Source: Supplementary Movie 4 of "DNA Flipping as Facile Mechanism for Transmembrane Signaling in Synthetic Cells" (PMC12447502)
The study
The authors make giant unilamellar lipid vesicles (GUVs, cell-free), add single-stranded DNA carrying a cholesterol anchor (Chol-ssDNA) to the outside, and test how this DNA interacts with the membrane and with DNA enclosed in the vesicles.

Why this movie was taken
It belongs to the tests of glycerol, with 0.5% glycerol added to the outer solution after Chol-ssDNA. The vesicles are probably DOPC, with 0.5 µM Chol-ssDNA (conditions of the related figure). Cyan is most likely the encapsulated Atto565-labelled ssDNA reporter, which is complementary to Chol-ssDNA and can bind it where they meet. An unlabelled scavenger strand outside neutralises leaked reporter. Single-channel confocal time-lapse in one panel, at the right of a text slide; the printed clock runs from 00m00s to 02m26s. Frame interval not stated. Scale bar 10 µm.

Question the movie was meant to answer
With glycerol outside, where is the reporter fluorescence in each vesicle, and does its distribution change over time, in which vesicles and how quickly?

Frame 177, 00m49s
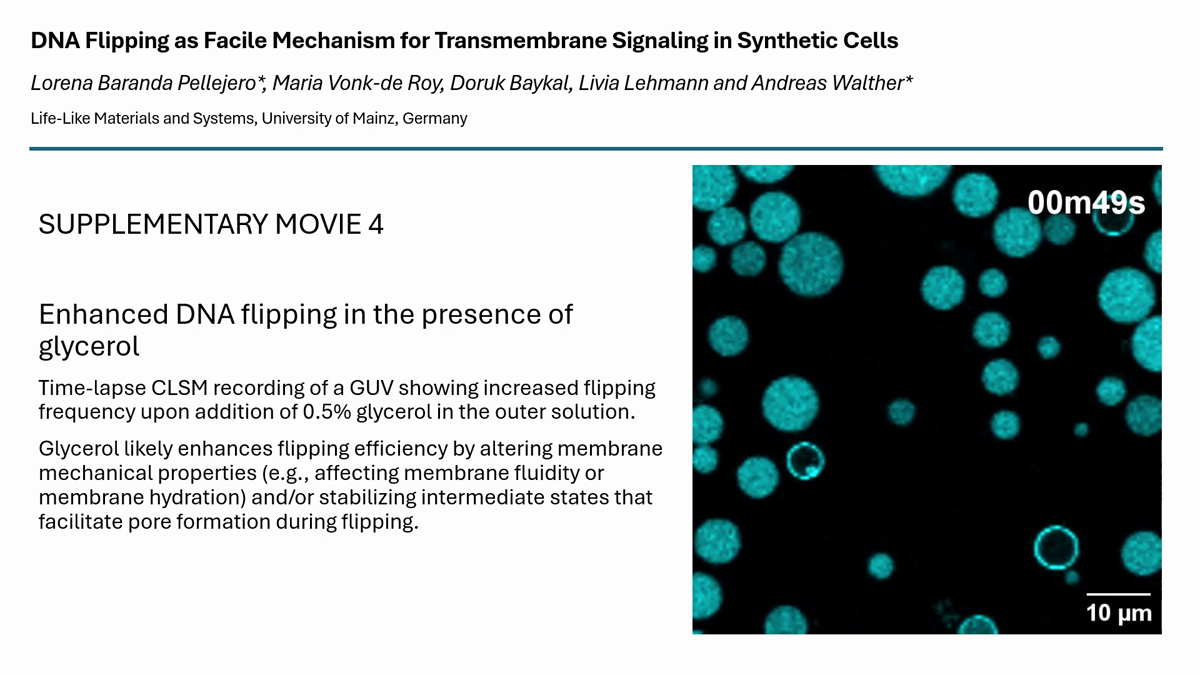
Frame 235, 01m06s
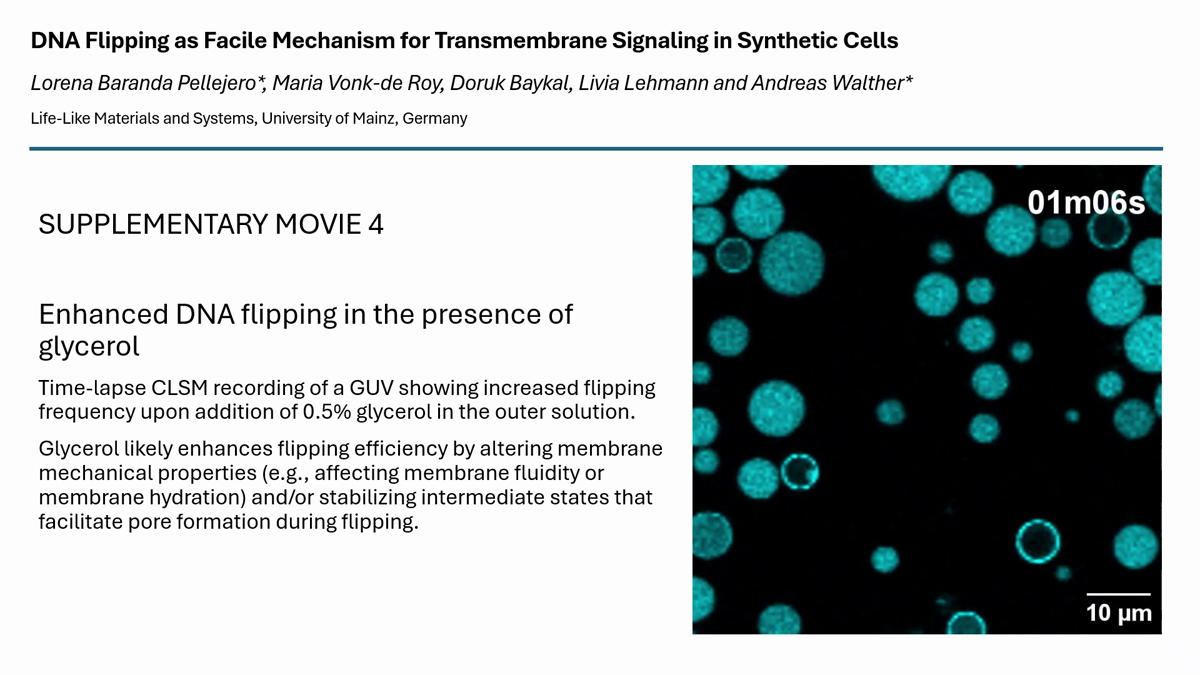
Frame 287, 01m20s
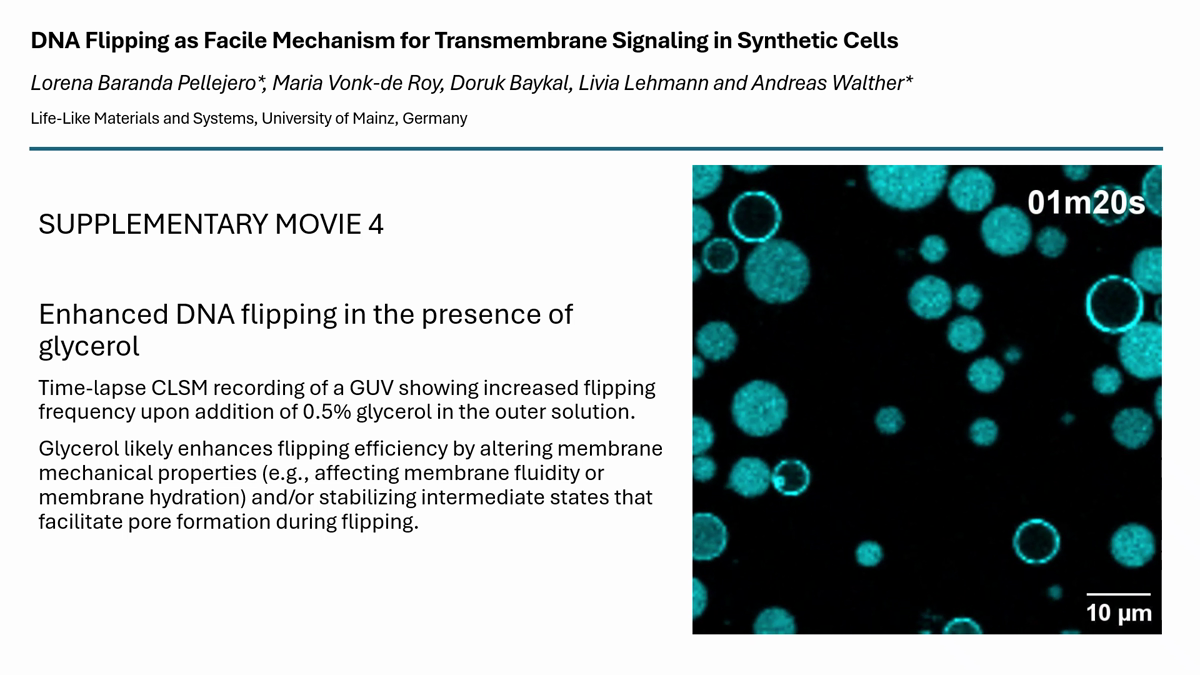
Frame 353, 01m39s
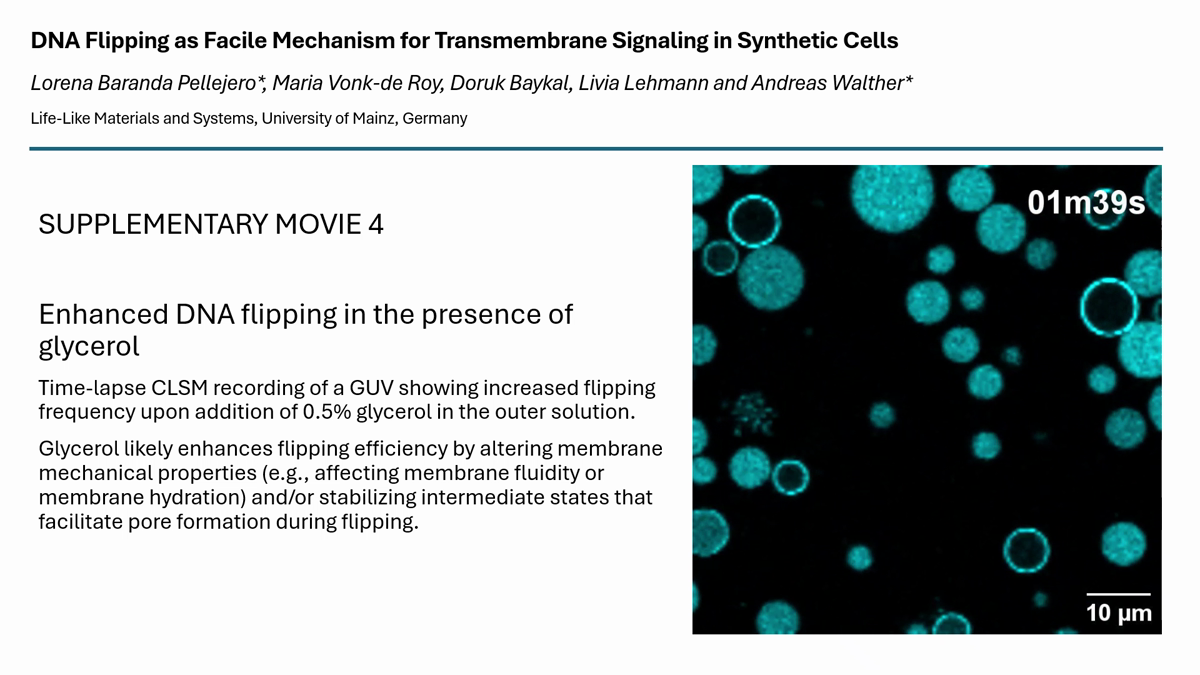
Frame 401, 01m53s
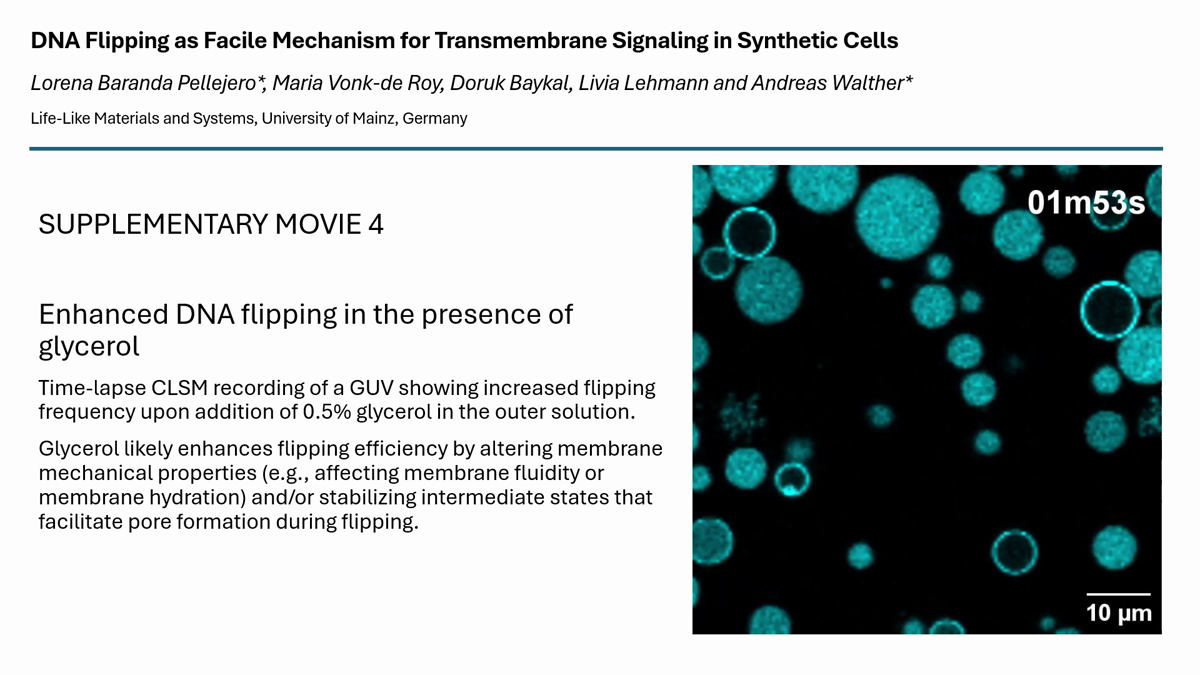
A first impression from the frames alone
Membrane labelling starts on one side and sweeps round the vesicle in about two seconds. Frames: a short bright arc appears on a still full lumen at 1m13s. At 1m14s about half the membrane is labelled, the far side is bare and the lumen is already clearly dimmer. The rim is complete by 1m15s and the lumen nearly empty by 1m17s, with little change in size. Established: short DNA mixes across such a lumen in well under a second, so the asymmetry must lie in where capture strands are on the membrane. Inference: Chol-ssDNA enters the inner leaflet through one local opening that joins the leaflets and spreads by lateral diffusion, rather than strands flipping independently over the whole surface. If so, the 'flip' is a single nucleation event per vesicle, and the profile of the spreading front contains the opening's size and strand flux.

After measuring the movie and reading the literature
DNA label sweeps around vesicle from one side
In one 9-micrometre vesicle the DNA label first appears on one patch of membrane and covers the whole rim within about 2 to 3 seconds; the paper already reports this one-point start, but in the two vesicles I could fit the label spreads faster than the paper's measured diffusion speed would allow.

A vesicle holding fluorescent DNA reporter sits near the right edge, below the clock. When cholesterol-anchored DNA reaches the inside of its membrane, reporter should leave the lumen and light the rim. The first reader saw this begin on one side. In this vesicle it does.

What cannot be tested comes first. One channel, one section and four or five exposures 0.85 s apart show neither which leaflet carries the label nor the opening itself. The reader's hope that the front yields the opening's size and flux cannot be met.

What is seen: at frame 262 a bright arc sits on a nearly full lumen. At 265 the near side has 0.70 of its final ring and the far side none, while the lumen is down from 169 to 100 grey levels. One-sidedness then falls from 0.85 to 0.34 to 0.04 in successive exposures. Scan timing is excluded by equal lumen halves, and an unswitched neighbour stays steady.

How general: 1 of 3 switching vesicles measured here is clearly one-sided; the other two are weak or noisy. Of four other movies, Movie 1 repeats it by measurement and Movie 3 by eye; Movie 2 shows no visible front and the slow event of Fig S7 looks uniform.

A local opening followed by spreading is the best reading for this vesicle, about 75%. It is the authors' own: 'starting from one point', emerging asymmetrically, then diffusing across the vesicle, plotted in Fig 3a-c. The finding is therefore already reported. Figs 2, 4 and 6 were not opened; Fig 4h could bear on it.

One thing is left over. The paper measures D of 0.33 µm²/s by FRAP and says this beats the ring's spread, so pores limit it. On a sphere asymmetry decays at 2D/R²; with that D, this vesicle would need about 30 s and Movie 1's about 270 s. They took about 2-3 s and 25-30 s. In both vesicles fitted, effective D is well above 0.33: at least about 10 here, with no firm upper bound, and 8-20 in Movie 1. Off-plane sources and clipping do not rescue 0.33; the hybridisation model agrees but its grid was coarse. The supplement uses the FRAP bleach radius for the whole ring and a 2 s bleach, so FRAP may have missed fast recovery. That is inference. The paper's conclusion may still hold for slow events, where filling is slower than spreading. Flow or many openings remain possible, about 30%.

Labelled Chol-ssDNA, FCS or millisecond FRAP, and fast imaging of many vesicles at one glycerol level would decide.

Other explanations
1. Collective transport (leaflet flow through the opening, or many or expanding openings) instead of passive diffusion from one point: about 30%, as a variant of the local-opening reading. For: D above 10 here is at or above what I recall for lipids in DOPC by FCS (about 10 µm²/s, from memory, unchecked) and well above the range of 1 µm²/s that one GUV FRAP paper reports (PMC7322398). Against: Movie 1 allows 8-10. No test here separates them.
2. Reporter leaks and binds the outer leaflet near a leak: about 12%. Against: scavenger outside, and the paper's Alexa 647 and FITC retention. Those controls are not described as having glycerol, and in-plane signal falls here from 40 to 25, which the move from volume to rim could also give; so not excluded.
3. Strands flipping independently over the whole surface: below 5% for this vesicle (far side -0.01, near side 0.70); open for the weakly one-sided events.
4. Scan timing, focus or tilt artefact: below 5%. Lumen halves equal, direction fixed, neighbour steady. The fitted centre does shift by several pixels, so motion is not zero.

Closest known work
PMC12447502 (source; opened in part; Figs 3, 5, S7) is the nearest: same one-point start and same mechanism. Left as new: the 2-3 s front with glycerol and the sphere-based check against the paper's own D.
PMC6013447 (opened, passages): a DNA nanostructure's toroidal pore scrambles about 10^7 lipids/s in GUVs; transport between leaflets through one opening, no travelling front of anchored DNA seen.
PMC7322398 (opened, passages): GUV lipid FRAP in the range of 1 µm²/s; no translocation.
PMC9722698 (search opening only): fusion peptides heterogeneously distributed on a GUV when it porates; a peptide, not DNA.

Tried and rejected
Scan-order artefact: lumen halves equal. Clipping in Movie 1: censored fit unchanged. Off-plane source: 30° and 50° tilts lower Movie 1 to 8-10 but never near 0.33. Slow hybridisation: capture model gives rms 2.30 at D = 0.33, 0.45 at 3, 0.16 at 10 and about 0.13 at 15-40; several parameters sit at the edge of a coarse grid, so the low-D misfit is overstated and this is supporting evidence only. Not possible: front fit on the second fast event (too few exposures), front fit on Movie 3 (not spherical), area scaling (two vesicles, conditions differ). First scale-bar readings hit slide background; clock detection returned nothing, so times come from the given frame-to-clock table.

